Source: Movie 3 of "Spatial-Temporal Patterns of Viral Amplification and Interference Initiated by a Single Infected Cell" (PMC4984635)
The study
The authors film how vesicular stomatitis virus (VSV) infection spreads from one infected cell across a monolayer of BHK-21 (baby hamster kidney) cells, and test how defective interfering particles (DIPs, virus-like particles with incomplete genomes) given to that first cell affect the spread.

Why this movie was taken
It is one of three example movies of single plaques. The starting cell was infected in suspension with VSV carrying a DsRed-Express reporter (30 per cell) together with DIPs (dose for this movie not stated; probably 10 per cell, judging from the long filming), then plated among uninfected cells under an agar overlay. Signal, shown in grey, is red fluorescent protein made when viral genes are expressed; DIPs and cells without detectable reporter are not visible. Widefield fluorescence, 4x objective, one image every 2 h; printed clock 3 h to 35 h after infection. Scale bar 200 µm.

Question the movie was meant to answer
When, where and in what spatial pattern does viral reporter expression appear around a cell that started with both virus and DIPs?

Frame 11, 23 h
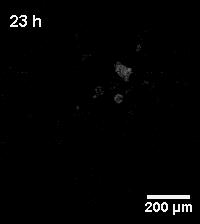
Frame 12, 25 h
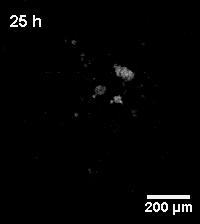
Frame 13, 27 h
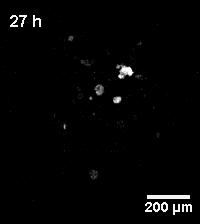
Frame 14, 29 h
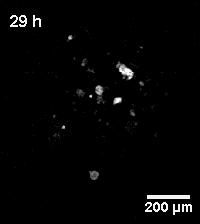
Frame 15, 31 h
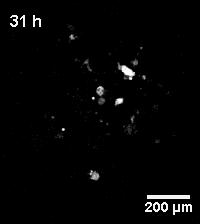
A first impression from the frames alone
The earliest visible cell is off-centre, so the true founder may have stayed dark or dim. Later expression is not arranged around the first source. By eye, the scattered sources at 35 h centre near the second and third sources, roughly 150 µm from where the first source lay, and most lie on one side of it. If progeny spread about equally in all directions, this geometry points to a founder in the central group that expressed reporter late, weakly or never, while the first bright cell was a neighbour that received virus with few DIPs. A DIP-loaded founder that transmits while dark would fit interference. Directional fluid flow under the agar, or chance with so few sources, could give the same asymmetry.

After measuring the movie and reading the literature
First glowing cell sits off-centre in patchy plaque
In one filmed patchy virus plaque, 23 of 28 later glowing spots lie on one side of the first, about 160 µm from it on average position, but chance spread from a visible starter cell can give the same lopsidedness, so the film cannot tell whether the true starter cell stayed dark.

The decisive test, a founder marked before plating, was not done by the authors and cannot be done from these pixels. This is also one plaque.

What is seen: nothing rises above noise to 17 h, then one source appears at 19 h. Of 28 later sources at the middle threshold, 23 lie to one side of it. Their centroid is 150-176 µm away across six detection settings, and the bias persists inside the radius the crop does not cut. The observation is real.

What is untested is why. The first reader assumed that progeny spread evenly around one founder. I compared model plaques in which the founder was visible with ones in which it was hidden and its first daughter was taken as the first source. If infected cells go on to infect others, both produce the observed offset about equally often (likelihood ratio 0.87-1.10). If the founder seeds everything itself, the observed offset strongly favours a hidden founder (0-0.5% of visible-founder runs against 16-17%). The film does not measure which regime holds. Several rounds seem likely over 16 h, so I lean to a visible founder, but that is inference.

The authors' patchy simulation, 1 of 1, has a known visible founder and becomes more lopsided (offset/Rg up to 1.18) than the film (0.68-0.89). It shows that a dark founder is not required. It is an imperfect control: one selected run, from a model that underpredicts distant spread at this dose. The other two filmed plaques are centred, 0.01-0.21, as are normal and, mostly, slow simulations; dense spread should be.

Other tests were indecisive. Cohort centroids wander. Appearance times fit an origin at the first source or 150 µm from it, and one of six settings favours the centroid. Three of three foci new at 23 h lie 123-191 µm from the first source, which suits daughters or siblings. Onset at 19 h is ordinary for this dose. Another spreading founder nearby is unlikely, about 0.7%. Local flow is not excluded.

The paper reports asymmetric patchy spread and proposes DIP-rich dark cells. It places centres at early fluorescence maxima and calls them the initially infected cell. What remains new is a measured offset in one plaque and a modest caution about that assumption. A two-colour follow-up has the tool to check it; the passages I read do not.

Verdict: offset confirmed; a dark founder is neither shown nor excluded (about 22-25%).

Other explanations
1) Dark or dim founder in the central group, first source a daughter: about 25%. FOR: the geometry, if one founder seeded most foci directly; the paper infers undetected DIP-rich cells. AGAINST: no geometric support under chain spread; timing does not locate another origin: best fits 80-157 µm from the first source with broad bootstrap intervals (28-393 µm); rank correlation of distance with time is 0.21-0.41 from the first source and 0.14-0.36 from the centroid. In 5 of 6 settings the first source does as well or better; in 1 of 6 (threshold 10, small merge radius) the centroid does better, 0.36 against 0.27. Low power. 2) Directional flow or local unevenness of cells, agar or DIPs: about 10%. FOR: one-sided bias. AGAINST: not seen in 2 of 2 other plaques, which do not exclude local flow. 3) Second founder or carry-over virus: about 4%. 30 infected cells per well give about 6% chance of another within 500 µm, about 0.7% for one that spreads (assuming a 380 mm² well and 12% spreading); washing three times argues against carry-over. 4) Crop, drift, seam or display artefact of the offset: about 3%. Bias persists inside the uncropped radius; no duplicate frames. A faint row at y≈72 crosses the first source, but that source is compact and brighter. Stage drift was not separately measured.

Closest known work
Nearest: PMC4984635 (opened, the source): same plaque, asymmetric patchy spread and dark DIP-rich cells reported; it assumes the early maximum is the founder. Left as new: the measured offset in this one plaque, and the caveat that the founder's identity is untested. PMC5600374 (passages opened): two-colour VSV and DIP reporters, patchy spread with DIP-dominated areas and longer delays; it could reveal a DIP-loaded founder, but the passages read give no founder-position test, and it says most coinfected cells are not fully shut down. PMC10569632 (passages opened): stochastic model in which DIPs make spread patchy; no founder-position test in the passages read. PMC4719634 (single-cell kinetics with DIPs): not available, so it was not checked whether a single founder can first glow at 19 h.

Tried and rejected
Averaging frames 1-8 for a faint founder: no convincing source; strongest peaks were the y≈72 row artefact, and the clipped display means this cannot exclude one. Origin fitting by distance and time: too broad here, though it returned origins 62 and 12 µm from the first source in Movies 1 and 2. First toy calculation compared only visible founders; the needed hidden-founder comparison was added and weakened my reading. Early Movie 6 measurements failed on text, borders and a misread scale bar; redone in a check.

